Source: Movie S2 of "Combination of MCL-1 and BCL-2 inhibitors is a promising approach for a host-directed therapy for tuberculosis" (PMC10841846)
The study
The authors test drugs that inhibit the anti-apoptotic proteins MCL-1 and BCL-2 as a host-directed therapy for tuberculosis, in macrophages and in a human in vitro granuloma model made by adding Mycobacterium tuberculosis to peripheral blood mononuclear cells (PBMCs).

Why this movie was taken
It is part of the description of the granuloma model, and is the uninfected condition of a pair (the other movie shows infected PBMCs). The PBMCs come from donors with latent tuberculosis infection and were left uninfected, with no drug treatment mentioned. Single panel, bright field, no fluorescent marker, 4x objective, cells kept at 37 °C and 5% CO2. One image every 6 h from 0 to 138 h; the number at upper right is the time in hours. Scale bar (bottom right) 100 µm.

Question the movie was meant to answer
How are PBMCs arranged in the dish without infection, and does that arrangement change over several days?

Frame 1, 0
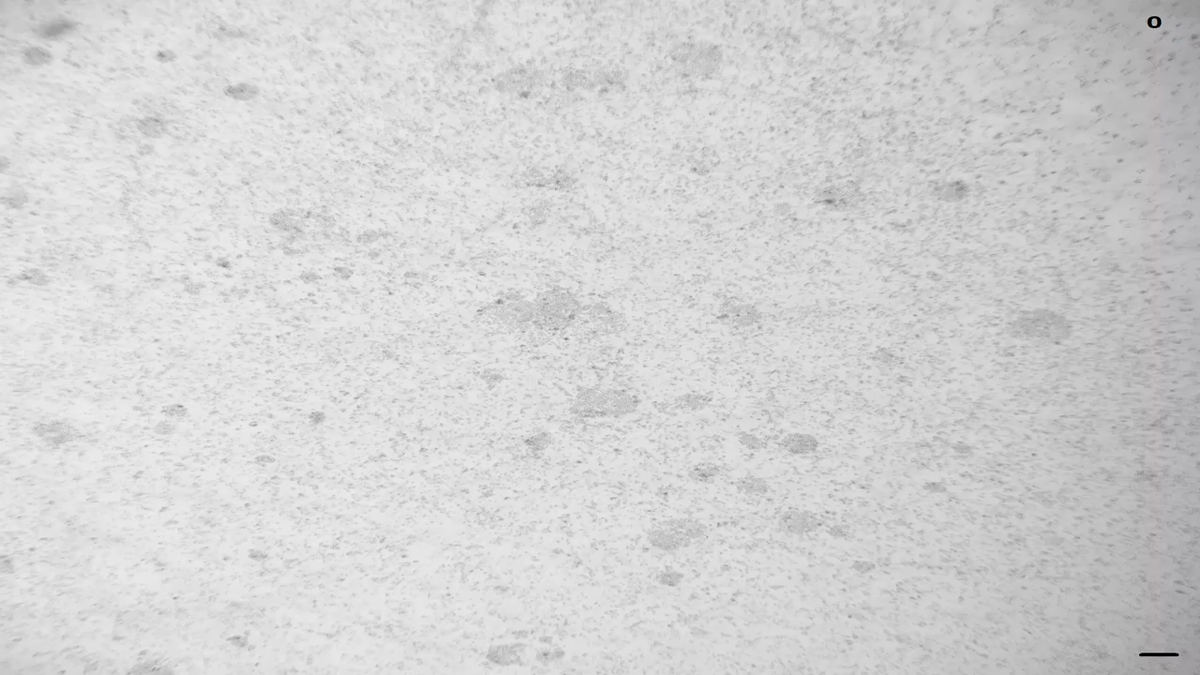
Peripheral blood mononuclear cells are a mixed population of mostly T cells, with B cells, NK cells and monocytes. In culture, monocytes generally settle, adhere and mature toward macrophages, while lymphocytes stay rounder, crawl and bind briefly to neighbours through integrins such as LFA-1. When *M. tuberculosis* is added, infected macrophages release chemokines and cytokines including TNF, and memory T cells from latently infected donors respond to the antigens, so cells gather into granuloma-like clusters. This dish probably lacks that stimulus and so tests how much clustering the cells do on their own over almost six days.

At 0 h most cells are dispersed as a dense carpet of single cells across the dish, but clustering is not absent: dozens of patches are scattered among them, many about 100–150 µm across, with a larger merged group near the centre. Most patches are pale and grainy with ragged edges, suggesting loose, shallow aggregates; a few are darker and may be thicker. They could be clumps left from cell preparation or early adhesion around monocytes, particularly if filming began some time after plating. Without markers, cell types and viability cannot be told, and the streaked look of cells, aligned within regions, is probably optical rather than true elongation.

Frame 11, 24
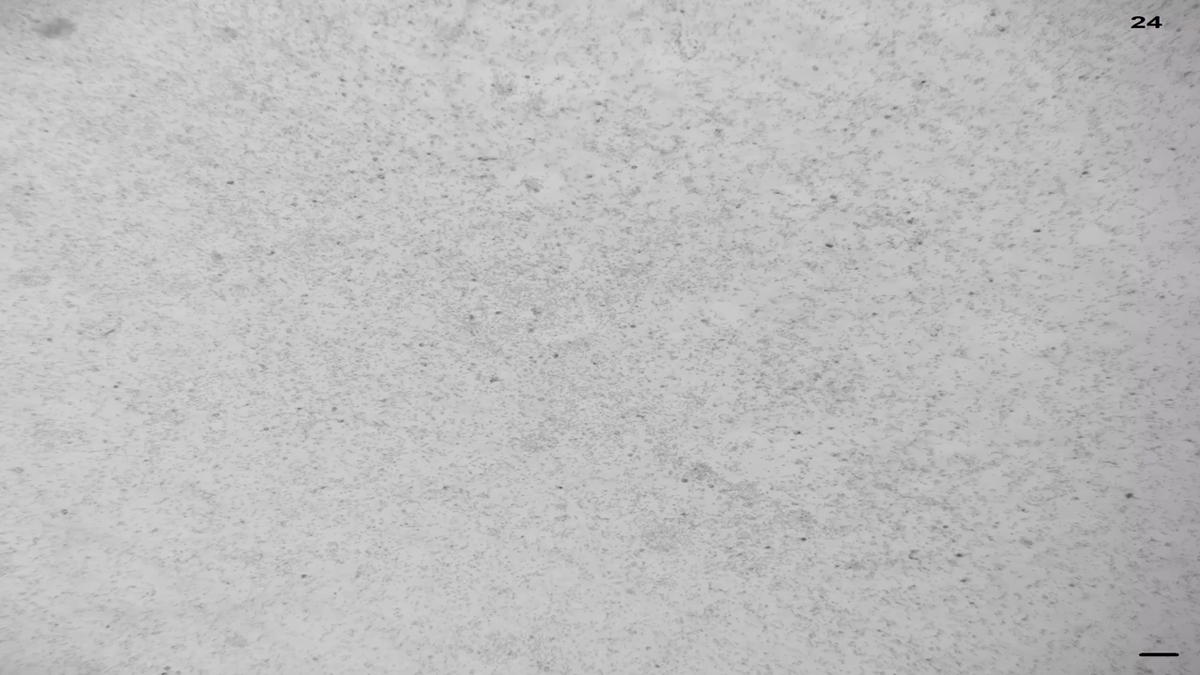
The PBMCs lose most of their starting clusters over this day and spread into a nearly even layer of single cells, so whatever held the patches together was not maintained. The loss is gradual rather than a single event. At 6 h nearly all patches are still in place, although some, including the central group, are broader and fainter. At 12 h most can still be seen but are clearly paler, and a few small, dense clumps appear briefly. At 18 h only about half stand out, and by 24 h there is only faint, loose crowding with scattered dark cells or tiny clumps, plus one dark patch at the upper left edge that hardly changes and may not be cellular.

Fading in place, over hours, fits motile lymphocytes crawling out of weakly bound aggregates. Without antigen and sustained chemokine or TNF signals, integrin contacts probably stay brief. Passive loosening of preparation clumps or medium movement could contribute, and death within patches cannot be excluded. This makes the patches more likely to be temporary clumps than early granuloma-like structures.

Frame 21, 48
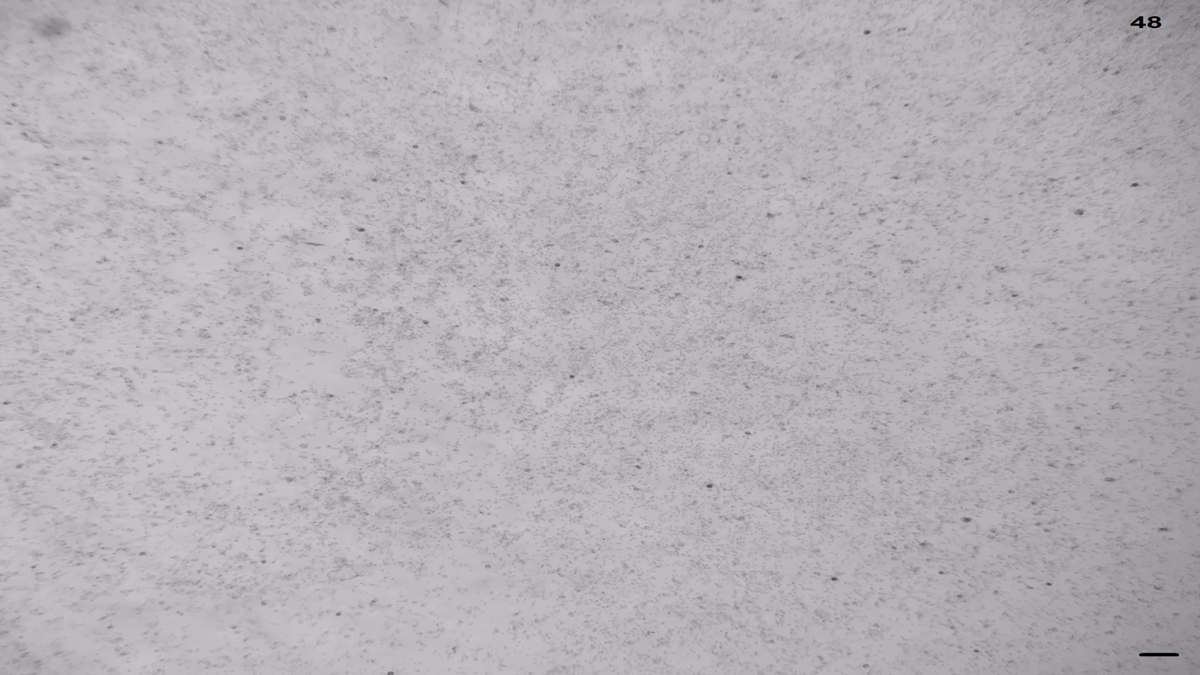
The PBMCs stay dispersed through the second day, and the clusters lost earlier do not re-form, but their layer becomes less even. Cells still bunch weakly: a few small, ragged clumps stand out in the lower central area at 30 h, and faint patches at 36 and 42 h, but none persists as a compact aggregate to 48 h. By then the far left of the layer has opened into gaps, with roughly 15% fewer small cells than at 24 h, while cells crowd slightly just left of centre and the right side is about as much denser.

The layer is therefore rearranging rather than frozen, and even neighbouring cells do not keep their arrangement from one frame to the next. Lymphocytes probably crawl, touch and separate; medium movement could also shift loose cells, and six-hour gaps prevent tracking. Loss on one side with gain on the other looks more like redistribution than general death, although survival cannot be judged in bright field. Without an antigen or chemokine source to favour one site, local crowding would have nothing to stabilise it. Scattered dark bodies remain, perhaps larger cells, tiny clumps or dead cells. The patch at the upper left stays fixed while cells shift around it, which strengthens the case that it is not cellular.

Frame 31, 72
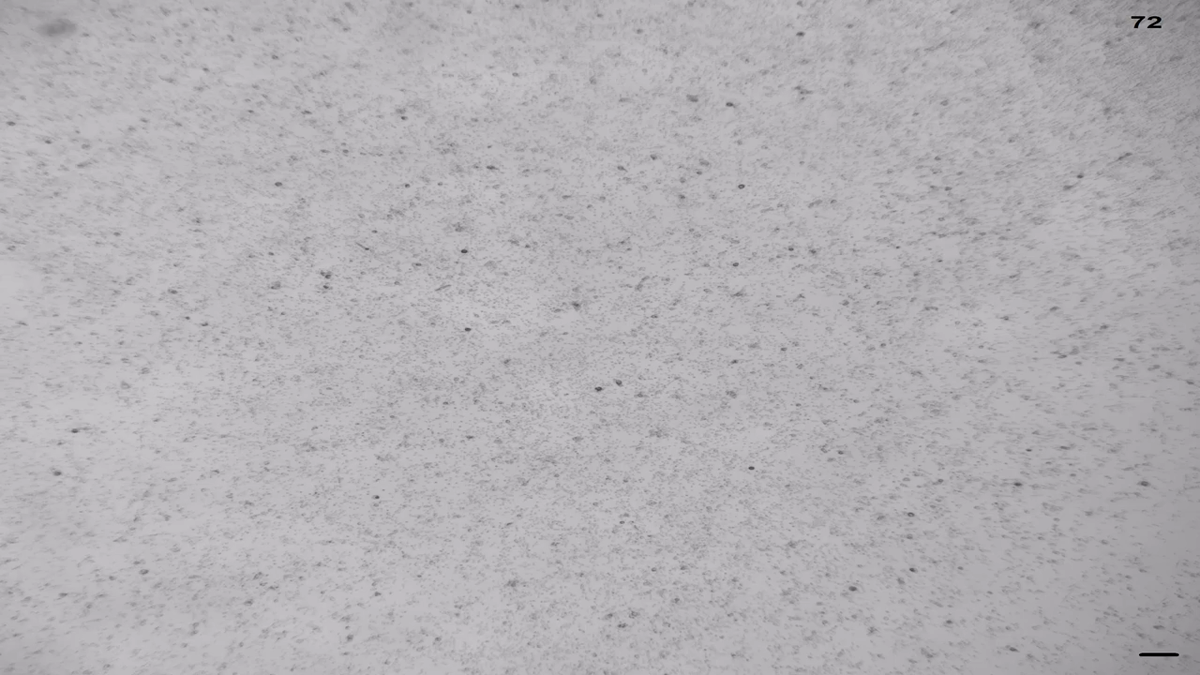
The PBMCs remain dispersed through the third day and become more evenly spread again. The crowding left of centre at 48 h breaks up, faint gatherings near the left edge at 54 and 60 h are gone by 66 h, and the gaps on the left, widest at 54 h, fill back in by 66 h. Local contacts still do not build into a lasting aggregate, and sparse areas do not have to be permanent. This is what would be expected if lymphocytes meet and separate without an antigen-driven focus to hold them.

Both crawling and medium movement may mix the cells. A thin fibre, probably debris, moves by roughly 100 µm between 54 and 60 h, so the medium or dish was probably disturbed. From 60 to 72 h the fibre shifts only slightly, yet the cells around it still rearrange completely, which favours crawling, unless the fibre is stuck to the dish.

Dark bodies become clearly more numerous, by more than half between 48 and 72 h, although most are still small. They could be monocytes enlarging toward macrophages, tiny clumps or dying cells. Most do not hold the same positions between frames, which argues against many being firmly anchored cells. The layer stays dense except at the lower right, where small cells are slightly fewer by 72 h.

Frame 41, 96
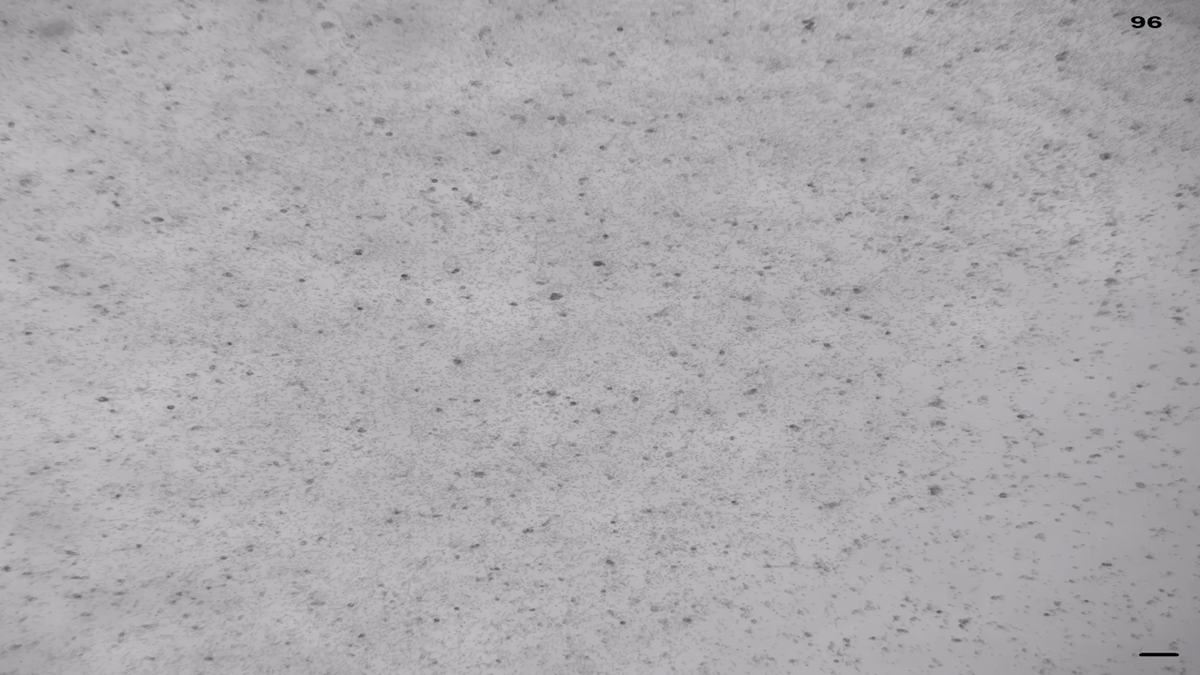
The PBMCs still form no large aggregates on the fourth day, but their layer becomes less even. Small cells thin out toward the lower right, faintly at 78 h and more clearly from 84 to 96 h, by more than a quarter in all, leaving gaps between larger dark bodies, while the layer stays dense elsewhere. Unlike the gaps on the left at 48–54 h, which refilled within half a day, this one keeps widening. Because it is local, redistribution by crawling or medium movement seems more likely than dish-wide death, although local detachment or death cannot be excluded.

Across the dish, dark bodies gradually become more numerous and larger, many about 20–30 µm across by 96 h, well above the small cells around them. Some may be monocytes maturing into macrophages, which in other cultures takes several days; ragged ones are probably knots of a few cells, perhaps lymphocytes bound to a monocyte. Most still change position between frames and remain far smaller than the starting patches, so any self-association is weak and does not build granuloma-like structures.

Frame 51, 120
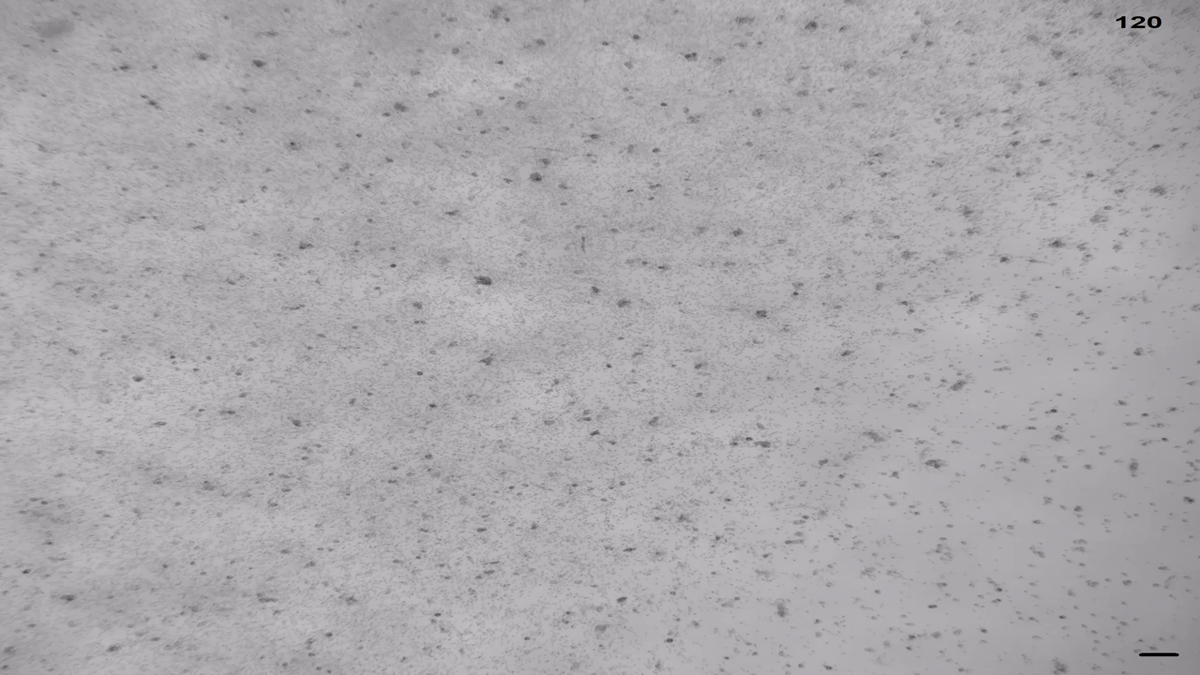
The PBMC layer keeps opening on its right side during the fifth day: the sparse area at the lower right spreads upward and inward step by step, and by 120 h reaches well up the right side. Mainly the small cells, probably lymphocytes, disappear there, about 40% of those left at the lower right, while larger dark bodies remain scattered over nearly bare dish. The steady, one-sided advance would fit gradual redistribution, but the dark bodies show no shared direction of travel that would reveal a current, and no clear matching build-up appears elsewhere. Some small cells may also have joined clumps, and local detachment or death is still possible. Away from the right side the layer stays dense, including a paler area near the centre that still holds as many small cells as its surroundings.

The number of dark bodies now levels off, but the largest keep growing. Some are ragged groups about 40–50 µm across, so cells probably still bind one another modestly, adding to existing knots more than starting new ones. Most change position between frames, suggesting loose knots rather than firmly spread macrophages. Without a sustained antigen focus, such contacts would be expected to stay small, and none approaches the size of the starting patches.

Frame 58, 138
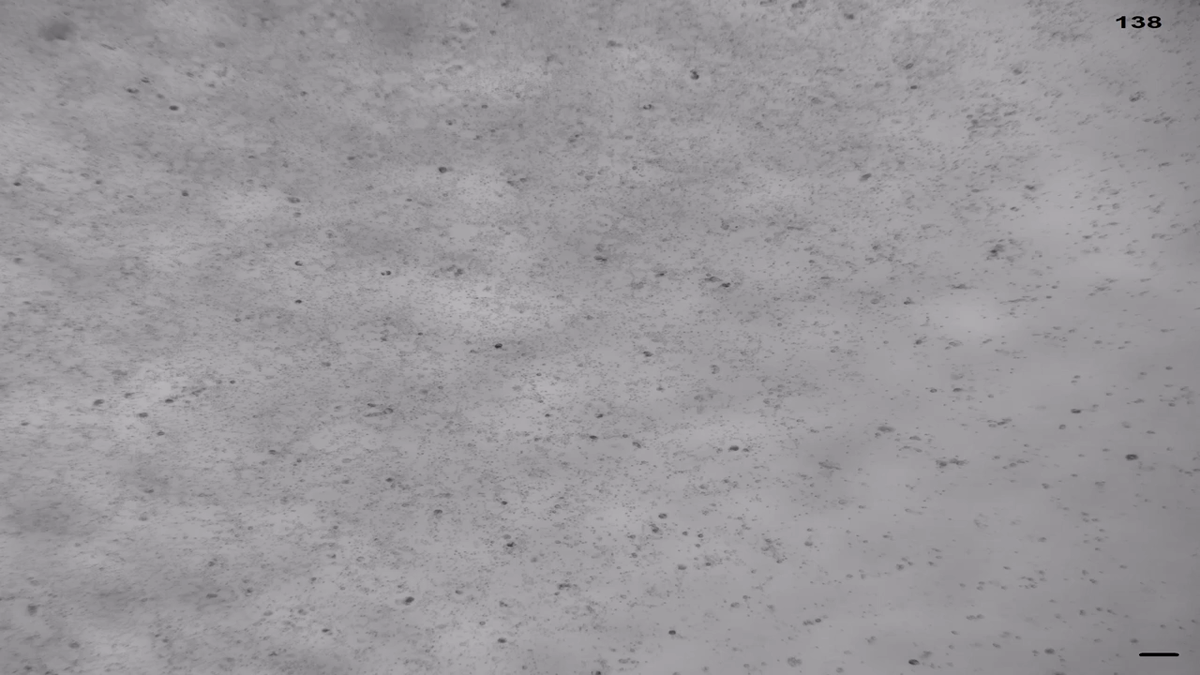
The PBMCs end the movie still dispersed, with no compact granuloma-like aggregate after almost six days. From 120 to 132 h the layer changes little: small cells stay sparse on the right, and the number of dark bodies holds steady. A few of the largest knots, 50 µm or more across, can be followed for the first time; they shift by only about 50 µm per frame and look compact at 132 h, so some contacts now last at least half a day.

Between 132 and 138 h these knots probably come apart. Where at least two of them were, there are now open, paler groups of separate cells, and a loose gathering about 100 µm across on the upper right lies where two compact knots stood at 132 h. Distinct dark bodies fall by about 40% over the dish, and small cells become sparser, mainly on the right. Weak integrin contacts without antigen would allow such loosening. The frame is darker and blurred on the right, but small cells on the left and in the centre keep their contrast while dark bodies fall there too, so focus is not an easy full explanation. One time point still cannot establish lasting dispersal or death. Overall, these cells' own adhesion gives only temporary association, a useful baseline for infected cultures.

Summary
PBMCs in this dish behave as a loose population whose contacts form and break without building lasting structures. At 0 h a dense carpet of single cells holds dozens of pale, loose patches, many 100–150 µm across. These fade gradually in place between 6 and 24 h, leaving the cells nearly evenly spread. From 24 to 72 h weak local crowding comes and goes, and gaps open on the left by 48 h and refill by 66 h. From about 78 h small cells, probably lymphocytes, thin out at the lower right, and the sparse area extends up the right side by 120 h. Meanwhile darker bodies, probably enlarging monocytes or knots of a few cells, become more numerous from about 48 h and larger through 132 h, the biggest passing 50 µm. At 138 h many have faded and some knots have apparently loosened. In other work, infected PBMCs form aggregates with macrophages inside and T cells outside (PMC5004613), and modelling of cultures from latently infected donors points to TNF and IFNγ (PMC11915833). Without antigen, integrin contacts probably stay brief, which would explain this behaviour. Crawling and medium movement may both redistribute the cells.

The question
The movie answers this largely. The PBMCs lie mostly as a dispersed layer of single cells, and that arrangement does change: early patches (0 h) are lost by 24 h, the layer is uneven but dispersed at 48 h, more even at 72 h, and sparse on the right by 120 h, with scattered small knots. No compact granuloma-like aggregate forms and persists through 138 h. The companion movie supports the uninfected label: there, dark, compact aggregates about 60–80 µm across stand out by 96 h and larger ones by 138 h, and about half of the dark bodies hold their place between frames, against only a few percent here. The dispersed arrangement is clear. Its cause is not, because six-hour gaps hide cell paths and bright field shows neither identity nor viability. One field cannot represent every donor or well.

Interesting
First, the starting patches fade together between 6 and 24 h. They could be preparation clumps loosening, or monocyte–lymphocyte contacts ending. Pale patches are also present at 0 h in the infected dish, which favours a plating effect. The loss is clear; the cause is uncertain. Imaging every few minutes from plating, with CD14 and CD3 labels and LFA-1 blockade, would separate these.

Second, dark bodies become about three times as numerous between 48 and 120 h, then only larger, and fall by about 40% at 138 h. This could be monocytes maturing toward macrophages, small knots of cells, or dying cells. I am fairly sure of the trend but not of its meaning; the loosening of individual knots at 138 h suggests that at least the largest were groups of cells. Live labels for CD14, CD3 and death, with fixed focus and higher magnification, would test it.

Third, small cells thin out on one side from about 78 h, leaving larger bodies behind. Redistribution is possible, as the refilled gaps on day 3 show, but no shared drift direction and no clear matching build-up were seen, so local detachment, death or joining clumps remain open. Whole-well imaging with viability dye, tracked cells and inert beads would distinguish them.

